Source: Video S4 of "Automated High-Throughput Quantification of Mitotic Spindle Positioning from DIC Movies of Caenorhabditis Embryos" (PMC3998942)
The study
The authors wrote an ImageJ macro, ACT, that follows the two centrosomes (spindle poles) of dividing one-cell nematode embryos in plain DIC movies without fluorescent markers, and compare it with manual tracking.

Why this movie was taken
It is an example of the macro's output, overlaid on the DIC movie of a C. elegans N2 one-cell embryo treated by RNAi against klp-7 (mcak). Anterior is left, posterior right. There is no fluorescence: granular cytoplasm is filled with yolk granules, and centrosomes appear as smooth, granule-free areas. Overlay colours are drawn by the software: cyan for the anterior centrosome, magenta for the posterior. The circle is the scanning circle (SC), the small box the search limits (BB, boundary box), and the larger square the analysed window. A black line joins the two tracked positions, with their distance printed in µm. Images were taken every 0.5 s; the printed clock runs from 181.00 to 343.50 s in the usable frames. Acquisition scale was 0.129 µm/pixel; no scale bar.

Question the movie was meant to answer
Where does the macro place each centrosome over time in this embryo, and do the marks match the centrosomes visible in the DIC image?

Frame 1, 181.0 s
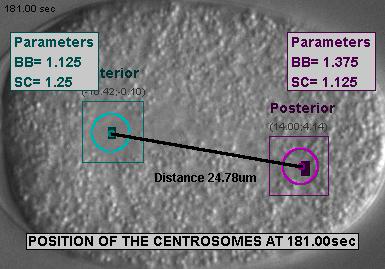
The one-cell C. elegans embryo is dividing, and its two centrosomes organise the spindle and send astral microtubules toward the cortex. In normal embryos, cortical dynein, anchored by GPR-1/2 and LIN-5, pulls on these microtubules more strongly at the posterior. The spindle therefore shifts posteriorly, elongates in anaphase and sets up an unequal division. KLP-7/MCAK is a kinesin-13 that depolymerises microtubules; in other studies, its loss gives more astral microtubules, fewer midzone microtubules and abrupt anaphase pole separation with spindle breakage (PMC4500558). This movie tests whether the macro can follow centrosomes under those conditions, using only the yolk granules that microtubule-rich regions exclude.

The poles are already far apart, 24.78 µm in a cell roughly 49 µm long, well beyond a normal metaphase spindle (about 12–14 µm). The cell is thus probably in anaphase or later, or its spindle has been pulled apart early; DIC does not resolve the chromosomes here. Smoother cytoplasm surrounds the anterior mark and extends inward from it, the posterior clearing is less distinct, and granules fill the middle of the cell between them. The posterior pole lies farther from the cell centre (14.0 versus 10.4 µm along the axis) and off to one side, so the spindle is posteriorly displaced and tilted about 10°. No cleavage furrow is visible.

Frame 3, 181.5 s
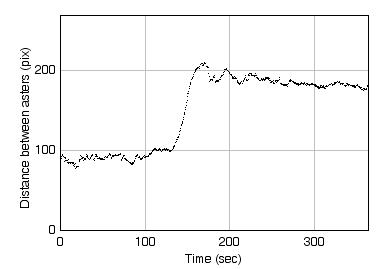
The plotted record of the whole run, not a half-second change, shows that the spindle had already finished its main elongation by 181 s. The poles held about 11–12 µm apart, then settled near 13 µm from about 110 s, a metaphase-like length that suggests outward pull was balanced by resistance within the spindle. From about 133 s they separated from 13 to 26 µm in under 30 s, roughly 0.5 µm/s, and peaked near 27 µm at 170 s. Wild-type anaphase elongation is several-fold slower, so cortical dynein probably pulled against a weakened or broken midzone, as expected without KLP-7, though a length trace cannot show breakage.

The poles then partly recoiled, with smaller rebounds near 197 and 225 s, before settling near 23 µm. This probably reflects the poles rocking as pull wanes; out-of-plane tilt or tracking jumps could contribute, especially to the abrupt drop near 175 s. The earlier 24.78 µm matches this post-peak phase, so that frame shows a spindle after its rapid separation.

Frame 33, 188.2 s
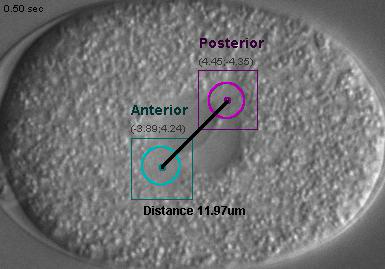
The embryo is now shown at its own clock time of 0.50 s, before elongation, so the poles have not collapsed from 24.78 µm to 11.97 µm. The centrosomes lie 46° off the long axis and flank a smooth, granule-free nuclear region near the cell centre. In the unmarked recording of this embryo, that region is two pronuclei pressed together, still with distinct outlines, so envelope breakdown has not yet happened. The macro's marks fit this geometry; each lies in a smooth clearing that extends farther outward from the pronuclei.

The position traces order what follows. The poles slowly rotate onto the long axis by about 125 s, probably as dynein pulls on astral microtubules. From about 100 s both poles move posteriorly, before the anterior pole reverses at about 137 s and they separate, each travelling roughly 7 µm. The posterior pole then rocks more widely than the anterior, consistent with stronger posterior cortical pulling. Its largest sideways swing coincides with the drop in pole distance near 175 s, so rocking and a tracking jump cannot be told apart from the traces.

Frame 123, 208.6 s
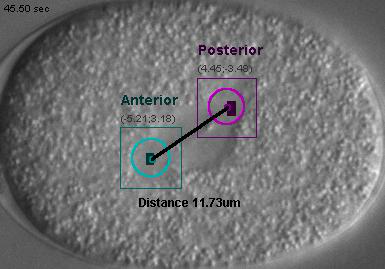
The nucleus–centrosome complex is turning toward the long axis while its two pronuclei, pressed together between the centrosomes, lose their round shape. On the embryo's clock (0.5 to 45.5 s), the line between the centrosomes falls from about 46° to 35° off-axis, mostly between 8.5 and 30.5 s; the later back-and-forth is within tracking scatter. Both centrosomes approach the axis by about 1 µm, and the anterior one also moves about 1.3 µm anteriorly. Their separation dips briefly to about 10.2 µm near 18 s and otherwise stays at 11–12 µm without a trend, so the pair turns largely as a unit.

Dynein pulling on astral microtubules probably supplies the torque, with the elongated cell shape favouring the long axis; without KLP-7, more astral microtubules might strengthen it, but one embryo cannot show that. In the unmarked recording, the pronuclei start round, then from about 10 s flatten and draw out toward the centrosomes, while the boundary between them persists. In other one-cell embryos, envelopes deform near the centrosomes early in breakdown, and microtubule pulling aids lamina disassembly (PMC8956289), so nuclear remodelling is probably under way. The marks still flank the pronuclei plausibly.

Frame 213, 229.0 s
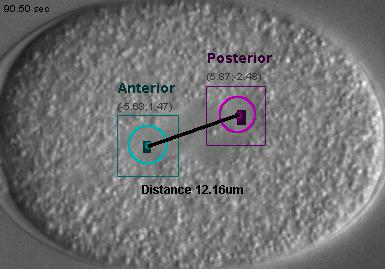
The nucleus–centrosome complex keeps turning toward the long axis while its pronuclear envelopes break down. From 45.5 to 90.5 s on the embryo's clock, the centrosome line falls from about 35° to 19° off-axis, somewhat more than in the previous 45 s. Both centrosomes approach the axis, the anterior by about 1.7 µm and the posterior by 1.0 µm. The posterior one also moves about 1.4 µm posteriorly, but their midpoint shifts only about 0.5 µm, so rotation dominates over displacement. Dynein pulling on astral microtubules still best explains this.

The separation ends at 12.16 µm; the brief dip to about 10.8 µm near 85 s reverses as the posterior mark shifts back, so it is probably tracking scatter. In the unmarked recording, the flattened pronuclei keep their outline and the boundary between them until about 65 s, then merge into one irregular granule-free region by about 80 s. The edge is lost while neighbouring granules stay sharp, so defocus is a poor explanation and envelope breakdown a good one; it lets microtubules reach the chromosomes. Granules near the centrosomes also line up in radial rows, as expected of large asters. The marks remain plausible, each toward the inner side of its clearing.

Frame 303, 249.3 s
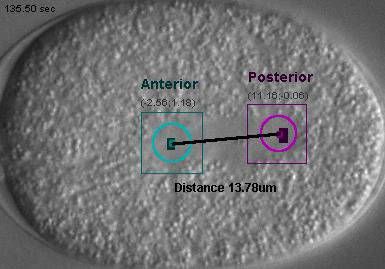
The embryo has moved from aligning its centrosomes to carrying the spindle posteriorly, probably as posterior cortical dynein outpulls the anterior side. Little shifts until about 98 s on the embryo's clock; then both poles travel posteriorly together, moving their midpoint about 4.1 µm by 135.5 s (roughly 0.11 µm/s). Separation rises from 11.95 to 13.21 µm between 98.5 and 112.5 s, then holds near 13 µm, so displacement continues while the spindle, probably intact, resists stretching.

Alignment finishes abruptly, from 13° to 3° off-axis between 112.5 and 120.5 s. The posterior pole then crosses the axis and returns, while the anterior moves sideways much less, suggesting early rocking driven from the posterior.

The smooth region now forms one continuous granule-free body between the poles, without a nuclear edge, as expected of a spindle assembled after envelope breakdown. The final 13.78 µm may mark the start of rapid separation, but the anterior pole has not yet reversed. The marks lie near the two ends of this region.

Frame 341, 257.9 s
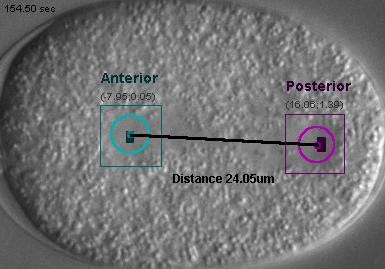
The spindle is now being pulled apart, confirming that 13.78 µm was the start of rapid elongation. The poles separate from 13.78 to 24.05 µm between 135.5 and 154.5 s on the embryo's clock (0.54 µm/s on average, against about 0.14 µm/s in the study's wild-type embryo). The posterior pole advances steadily at about 0.26 µm/s, while the anterior pole barely moves at first, then travels anteriorly at up to 0.5 µm/s before slowing, so the anterior pole drives the acceleration. Probably the midzone yields and frees it from posterior drag, letting anterior cortical dynein win. The midpoint ends only about 0.25 µm anterior to its start, so net posterior displacement has stopped.

The poles also rock in opposite directions, passing through alignment near 148.5 s, with the wider swing posteriorly.

The granule-free region stays continuous until about 147 s, then narrows, and granules close across its middle by about 153 s, leaving a smooth half around each pole. In the wild-type embryo the corridor stays open at the same pole separation. The midzone has therefore very probably broken, as in klp-7 mutants (PMC4500558), though microtubules are not visible. Anterior acceleration starts before this split, so the midzone may have been yielding while still continuous.

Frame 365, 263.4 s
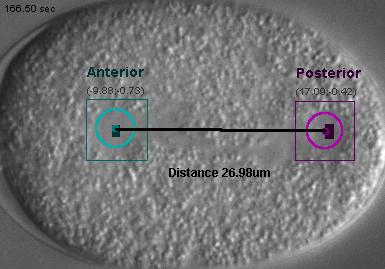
The spindle poles are nearing the limit of their separation, as outward cortical pull on their astral microtubules meets growing resistance or wanes. Between 154.5 and 166.5 s on the embryo's clock, the distance rises from 24.05 to 26.98 µm (0.24 µm/s, under half the earlier average), fastest in the first 4 s. The anterior pole supplies most of it, travelling 1.9 µm against 1.0 µm for the posterior. The posterior pole, now about 7–8 µm from its cortex, mostly hovers near 17 µm; its small reversals are tracking steps. Its shorter astral microtubules may now resist further approach by pushing on the cortex.

Both poles shift sideways in the same direction, the posterior by 1.8 µm and the anterior by 0.8 µm, unlike the earlier opposed rocking. The stronger posterior swing still fits greater posterior pulling.

Two separate smooth regions remain, one reaching about 8 µm inward from the posterior mark and the other about 9 µm inward from the anterior mark, with granules between. Because the arrangement is similar at both ends, each is probably a half-spindle trailing its chromosomes, rather than a sign that the posterior mark alone is misplaced. No furrow is visible.

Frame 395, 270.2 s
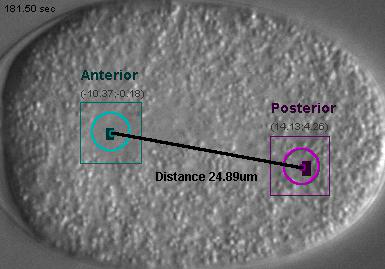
The posterior pole swings hard to one side as the spindle stops lengthening, probably because cortical dynein now pulls unequally on its astral microtubules across the cell's width. From 166.5 to 174.5 s on the embryo's clock it moves sideways by about 4.3 µm, fastest after 171.5 s (about 0.7 µm/s averaged over 3 s). The smooth cytoplasm around the pole shifts the same way by about 2 µm, so the swing is real. The anterior pole shifts less than 1 µm the other way, then returns, so opposed, posteriorly dominated rocking resumes. The spindle axis tilts to about 10°.

Separation stays near 27 µm through most of this swing, then falls from 26.56 to 24.05 µm between 174.5 and 176.5 s. The posterior mark moves 2.45 µm inward with almost no sideways motion, about 1.6 µm of it in one second, then stays near 14 µm. The macro may have caught up with a centrosome it had misplaced. The smooth posterior region also fades and retreats inward over the next few seconds, however, so real recoil or a tilt out of focus may contribute. The later rise to 24.89 µm is mostly sampling-scale drift outward by both poles.

Granules still fill the gap between the two smooth halves, as expected of a broken midzone. No clear furrow is visible.

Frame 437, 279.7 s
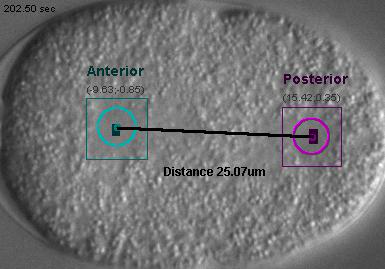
The posterior pole swings back to the long axis, probably because the balance of cortical dynein pull across the cell's width reverses. From 181.5 to 202.5 s on the embryo's clock, its sideways offset falls from 4.3 to 0.35 µm, fastest at 188.5–195.5 s (about 0.3 µm/s, less than half the outward swing), so rocking may be losing force. The tilt drops from 10° to about 3°. The anterior pole barely moves until 198.5 s, then shifts 0.9 µm sideways in the same direction.

The posterior pole also advances 2.3 µm between 184.5 and 195.5 s, raising separation from 24.20 to 26.14 µm before it slips to 25.07 µm. Rotation of a rigid spindle would advance it only a few tenths of a micrometre, so the poles are probably weakly coupled, as expected with a compromised midzone.

A granule-free clearing is discernible beside the posterior mark during the return, supporting its placement, although it extends inward. A dark depression in one lateral cortex, near the midplane between the poles, may be the first furrowing.

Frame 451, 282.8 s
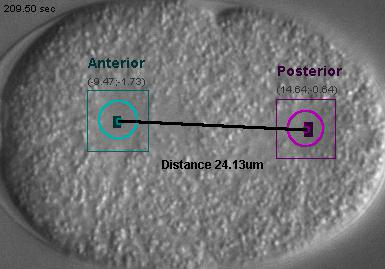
The embryo is starting cytokinesis. The dark depression in one lateral cortex sharpens into a notch between 202.5 and 209.5 s on the embryo's clock, so my tentative furrow was probably right. The notch lies about 3 µm posterior to the cell centre, within about 1 µm of the midplane between the poles. That fits the separated asters confining RhoA-driven actomyosin contraction to the zone between them, which in other studies they can do with a weakened midzone. Ingression is clear on this side only; the opposite cortex is too near the frame edge to judge.

Both poles shift about 0.9–1.0 µm toward the furrowing side while the tilt stays near 3°. The anterior moves mostly in one step between 204.5 and 206.5 s, while the posterior crosses the axis at about half its earlier return speed, consistent with waning rocking. Contraction or flow might carry both poles, but residual dynein pull could too.

Separation slips from 25.07 to 24.13 µm, mostly through unsteady inward posterior steps near tracking scatter. The posterior clearing still extends inward from its mark.

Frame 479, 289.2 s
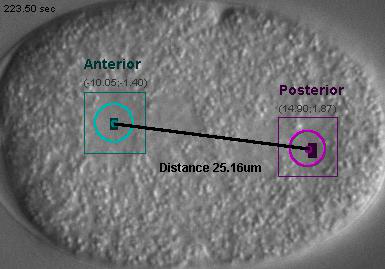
The posterior pole begins another sideways swing, so cortical dynein pull is evidently still shifting from one side to the other as cytokinesis proceeds. The pole holds its offset until about 214.5 s on the embryo's clock, then moves 2.6 µm away from the furrow notch by 223.5 s (about 0.28 µm/s). This matches its earlier peak return speed but not the 0.7 µm/s of the first outward swing. The anterior pole shifts less than 1 µm in the same direction, and the tilt rises from about 3° to 7.5°. The reversal weakens my suggestion that furrow contraction or flow carried both poles toward the notch; rocking is the simpler explanation.

Separation rises from 24.16 µm at 216.5 s to 25.16 µm, mainly through a late anterior step of about 0.9 µm, which may be renewed pull or tracking.

The notch sharpens with little inward progress, and a bright disturbance on the opposite cortex may be furrowing there. The smooth cytoplasm still extends inward from the posterior mark, leaving its exact fit uncertain.

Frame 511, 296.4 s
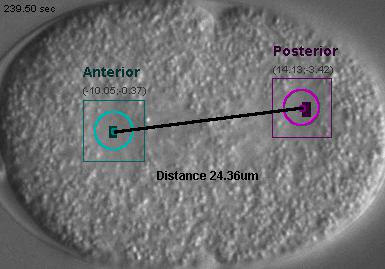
The posterior pole swings strongly back across the long axis, so cortical dynein is still pulling hard during cytokinesis; this weakens my earlier suggestion that rocking was waning. The pole barely moves until about 228.5 s on the embryo's clock, then travels 4.9 µm toward the first furrow notch by 239.5 s (0.44 µm/s on average, peaking near 0.55). The anterior pole moves about 1.8 µm the opposite way from 226.5 s. Opposed rocking has thus resumed, taking the tilt from about 9° on one side to 7° on the other.

Separation drops from 25.11 to 24.24 µm between 231.5 and 236.5 s, mainly through inward posterior movement, probably slight recoil or tracking scatter.

The first notch deepens, and the opposite cortex now indents too, confirming furrowing there. Both lie near the midplane between the poles, consistent with aster-positioned actomyosin contraction.

A smooth patch lags several micrometres inward of the posterior mark, perhaps cytoplasm around segregated chromosomes, so the mark's exact fit remains uncertain.

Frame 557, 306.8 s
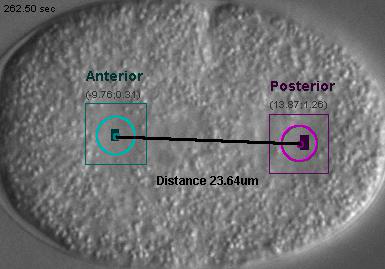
The cell is cleaving while cortical dynein still rocks the posterior pole. That pole reaches its turning point at about 243.5 s on the embryo's clock, then swings 4.9 µm away from the first furrow, mostly by 254.5 s. Sustained speed peaks near 0.6 µm/s before 249 s, about as fast as in the previous swing. One step of about 1.9 µm in a single second, near 252 s, is probably the tracker catching up, because the smooth cytoplasm around the pole moves the same way gradually, by about 3 µm over 15 s. The pole then stops about 1.3 µm past the axis. The anterior pole shifts less than 1 µm at a time, without a sustained swing, and the tilt goes from about 8° on one side to 2° on the other.

The first furrow lengthens from a notch into a cleft about 7 µm deep, still near the midplane between the poles, while the opposite furrow becomes harder to see. Ingression therefore looks one-sided, as is common in wild-type embryos, where one side of the ring leads (PMC12013513).

Separation stays mostly between 24 and 25 µm until 258.5 s, then drops to 23.64 µm as both poles move inward, perhaps because outward pull is easing; tracking scatter could contribute. The smooth cytoplasm stays inward of the posterior mark as the pole swings, as expected if it surrounds trailing chromosomes.

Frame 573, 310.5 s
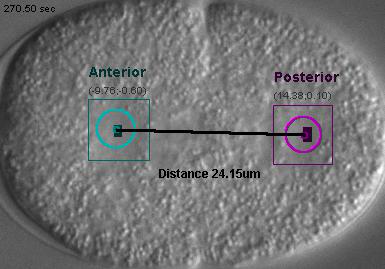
The posterior pole drifts back to the long axis more gently than in its recent swings, so cortical dynein pull may now be weaker or more evenly balanced across the cell's width. From 262.5 to 270.5 s on the embryo's clock, it moves 1.2 µm toward the first furrow, peaking near 0.23 µm/s against 0.6 µm/s in the last swing, and slows almost to a stop on the axis. Because earlier swings also began after a pause, this need not mark the end of rocking. The anterior pole shifts about 0.9 µm the same way, leaving the tilt near 2°.

Separation stays near 23.5 µm, then returns to 24.15 µm mainly through one anterior step of about 0.5 µm. The dip I linked to easing pull is therefore better read as tracking scatter.

The first furrow opens wider at the surface without clearly deepening, and an indentation is again discernible opposite, so ingression is uneven rather than strictly one-sided. Smooth cytoplasm still lies inward of the posterior mark.

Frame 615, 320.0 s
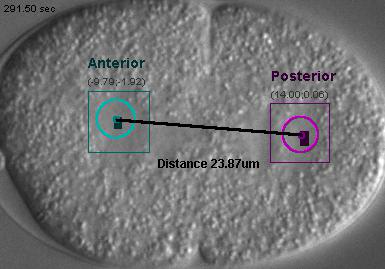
The rocking is becoming small and slow while the cleavage furrow closes in from both sides, so cortical dynein pull on the poles is probably fading. Between 270.5 and 280.5 s on the embryo's clock, the posterior pole drifts 1.2 µm past the axis toward the first furrow, then returns by the same amount by 291.5 s, at about 0.1 µm/s against 0.6 µm/s in the large swing near 250 s. The anterior pole barely shifts until 284.5 s, then moves 1.5 µm toward the first furrow (about 0.2 µm/s). Opposed motion thus resumes, now larger anteriorly, and the tilt reaches about 5°. Separation holds near 24 µm, so outward force has not collapsed.

The first furrow narrows into a sharp cleft about 9 µm deep, probably with its membranes drawn together, and the opposite furrow becomes a distinct notch after 284.5 s. Both remain near the midplane between the poles, so the actomyosin ring is contracting on both sides, though unequally. Smooth cytoplasm extends inward of both marks, so its presence at the posterior does not by itself show that mark to be off.

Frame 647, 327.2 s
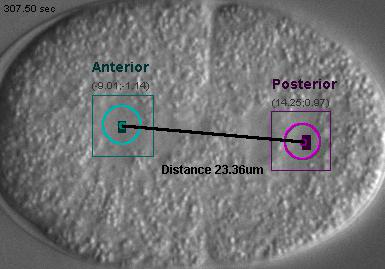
The embryo is cleaving deeper while the poles make only slow sideways movements, which supports a fading cortical dynein pull. The anterior pole's swing toward the first furrow ends at about 296.5 s on the embryo's clock, then reverses by 1.1 µm by 307.5 s (about 0.1 µm/s). The posterior pole steps unevenly by about 0.9 µm away from that furrow. The tilt peaks near 7° and returns to about 5°, with no swing like the one near 250 s.

Separation slips from 23.87 to 23.36 µm, mainly because the anterior pole moves about 0.65 µm inward after 299.5 s. Outward pull may be easing there, although ingression or cytoplasmic flow could also shift it.

The actomyosin ring keeps constricting: the first cleft reaches about 10 µm inward, and the opposite notch lengthens into a faint smooth line. Smooth cytoplasm lies inward of both poles, perhaps around segregated chromosomes, but no nuclear edge is visible. The marks remain plausible, with the posterior fit still uncertain.

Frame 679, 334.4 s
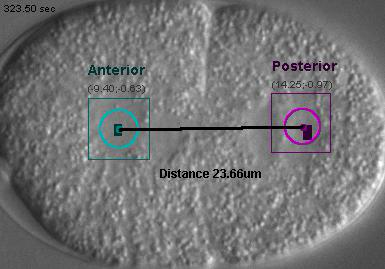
The embryo keeps cleaving, and cortical dynein pull on the poles, although weak, has not ended. Between 307.5 and 323.5 s on the embryo's clock, the posterior pole shifts 1.9 µm toward the first furrow, crossing the axis. It does so unevenly: about 1.1 µm in 2 s after 310.5 s, a partial return by 318.5 s, then another advance. The smooth cytoplasm inward of the mark shows no matching abrupt swing, so some of these steps are probably tracking scatter. The anterior pole moves only about 0.5 µm the opposite way, and the tilt falls from about 5° to 1°.

Separation dips to 23.05 µm, then recovers to 23.66 µm as the anterior pole moves outward, so my suggestion that outward pull was easing there is weakened.

The first cleft advances only slightly, to about 11 µm, while a faint line continues inward from the opposite notch, consistent with ongoing ring constriction. The smooth region inward of the posterior mark has a clearer inner boundary for part of the interval, perhaps the start of nuclear re-formation, though no nucleus is resolved.

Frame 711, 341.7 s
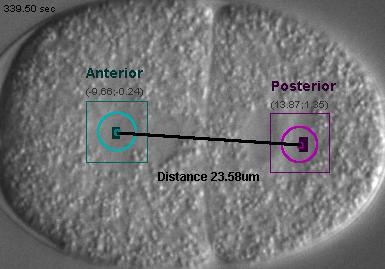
The actomyosin ring is closing from both sides, as a clear opposite cleft now meets the line that was previously faint. By 331.5 s on the embryo's clock, this cleft reaches roughly 8 to 9 µm inward, while the first is near 12 µm, so early unevenness is shrinking. A gap remains between their tips, and complete separation is not visible. The plane sits about 2 µm posterior to the cell centre, matching the midpoint between poles and forecasting a larger anterior daughter.

The posterior pole moves 2.3 µm away from the first furrow, over half in the first 3 s and the rest in small steps, recrossing the axis. The anterior pole shifts less than 1 µm, and the tilt reaches about 4°. Weak residual dynein pull is plausible, but the early step could include tracking correction. Separation fluctuates between 23.35 and 24.04 µm without sustained collapse.

Smooth cytoplasm inward of both poles keeps rounded edges, modestly strengthening the case for nuclear re-formation, though no envelope is resolved.

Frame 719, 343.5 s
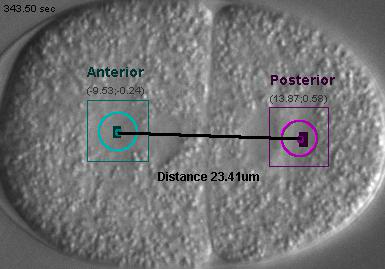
The embryo ends the recording still completing cytokinesis, with its spindle poles far apart and only weakly mobile. Between 339.5 and 343.5 s on the embryo's clock, the posterior pole drifts 0.8 µm back toward the axis (about 0.2 µm/s), cutting the tilt from about 4° to 2°. Residual cortical dynein pull could do this, but so could tracking. The anterior pole shows no net sideways shift, and separation stays near 23.5 µm.

The posterior mark's position along the axis is 13.87 µm in every sample, so it is either still or resting on the same image feature. It lies on the inner edge of its search box, but it does so through most of the movie, while moving both inward and outward, so this is no sign that the macro is holding it. Smooth cytoplasm reaches roughly 8 µm inward from both marks. In the study's wild-type embryo, nuclei re-form inward of the poles later in cleavage, so re-forming nuclei explain this cytoplasm better than a misplaced posterior mark.

The two clefts do not visibly advance, and the membrane between their tips stays unresolved, so complete separation is not shown. No nuclear envelope is resolved in either smooth region.

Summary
Cortical dynein positions the spindle by pulling astral microtubules from the centrosomes, probably more strongly posteriorly, while the spindle resists from within. On the embryo's clock, the nucleus–centrosome complex turned from 46° off-axis at 0.5 s to 3° at 120.5 s; the pronuclei deformed from about 10 s and lost their envelopes' outline between about 65 and 80 s. From about 98 s the assembled spindle moved posteriorly, soon holding near 13 µm. After 135.5 s the poles separated at about 0.54 µm/s, reaching 24 µm by 154.5 s and about 27 µm by 166.5 s; the study's wild-type embryo elongated at about 0.14 µm/s. Between about 147 and 153 s granules closed across the middle of the spindle, splitting it into two smooth halves, which the wild-type spindle did not do at the same length. This fits strong pulling breaking a weak midzone, as reported without KLP-7 (PMC4500558), although microtubules were not imaged. The posterior pole then rocked by about 5 µm until about 255 s, with weaker motion later. Furrowing was clear by 209.5 s, first on one side, then on both. By 343.5 s the two clefts had crossed roughly two-thirds of the cell along a slightly posterior plane, forecasting a larger anterior daughter, and smooth regions lay inward of both poles.

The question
Largely answered for the course, less so for fine position. The macro places the poles near the cell centre at first, at −2.6 and 11.2 µm along the axis by 135.5 s, and at −9.5 and 13.9 µm by 343.5 s. Against the unmarked recording, available to about 155 s, both marks lie in the granule-free clearings, often toward their inner side before elongation. Later, the smooth posterior region follows the large posterior swings, so these are real. Single posterior steps of 1.6–1.9 µm in one second, near 172, 176 and 252 s, are probably at least partly tracking corrections. Smooth cytoplasm extends inward of both marks, so it does not single out the posterior mark as wrong. Overall course and timing are credible; motions under about 1 µm are not. No manual track or centrosome marker is shown for comparison.

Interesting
1. The anterior pole hesitates, then accelerates to 0.5 µm/s after 135.5 s while the posterior pole advances steadily, and the spindle visibly splits only afterwards, by about 153 s. A midzone that yields before it breaks could free the anterior pole. The motion and the split are clear; the cause is moderately likely. Image tubulin, SPD-1 and histone, and cut the midzone by laser in controls.

2. Wide rocking overlaps cytokinesis. The wild-type embryo rocks just as widely (about 5 µm) but settles about 90 s after elongation starts, around the time its furrow first appears; here it lasts about 120 s, and the furrow begins after only about 60 s. Dynein pulling may last longer without KLP-7, and early aster separation may advance furrowing. With one embryo of each, confidence is low to moderate. Compare more embryos, and track GFP-labelled centrosomes after GPR-1/2 depletion.

3. Smooth regions reach several micrometres inward of both poles, still present at 343.5 s. They probably hold re-forming nuclei, which appear in similar places in the wild-type embryo. Confidence is moderate. Co-image histone, a nuclear-envelope marker and gamma-tubulin beside DIC, with and without klp-7 RNAi.

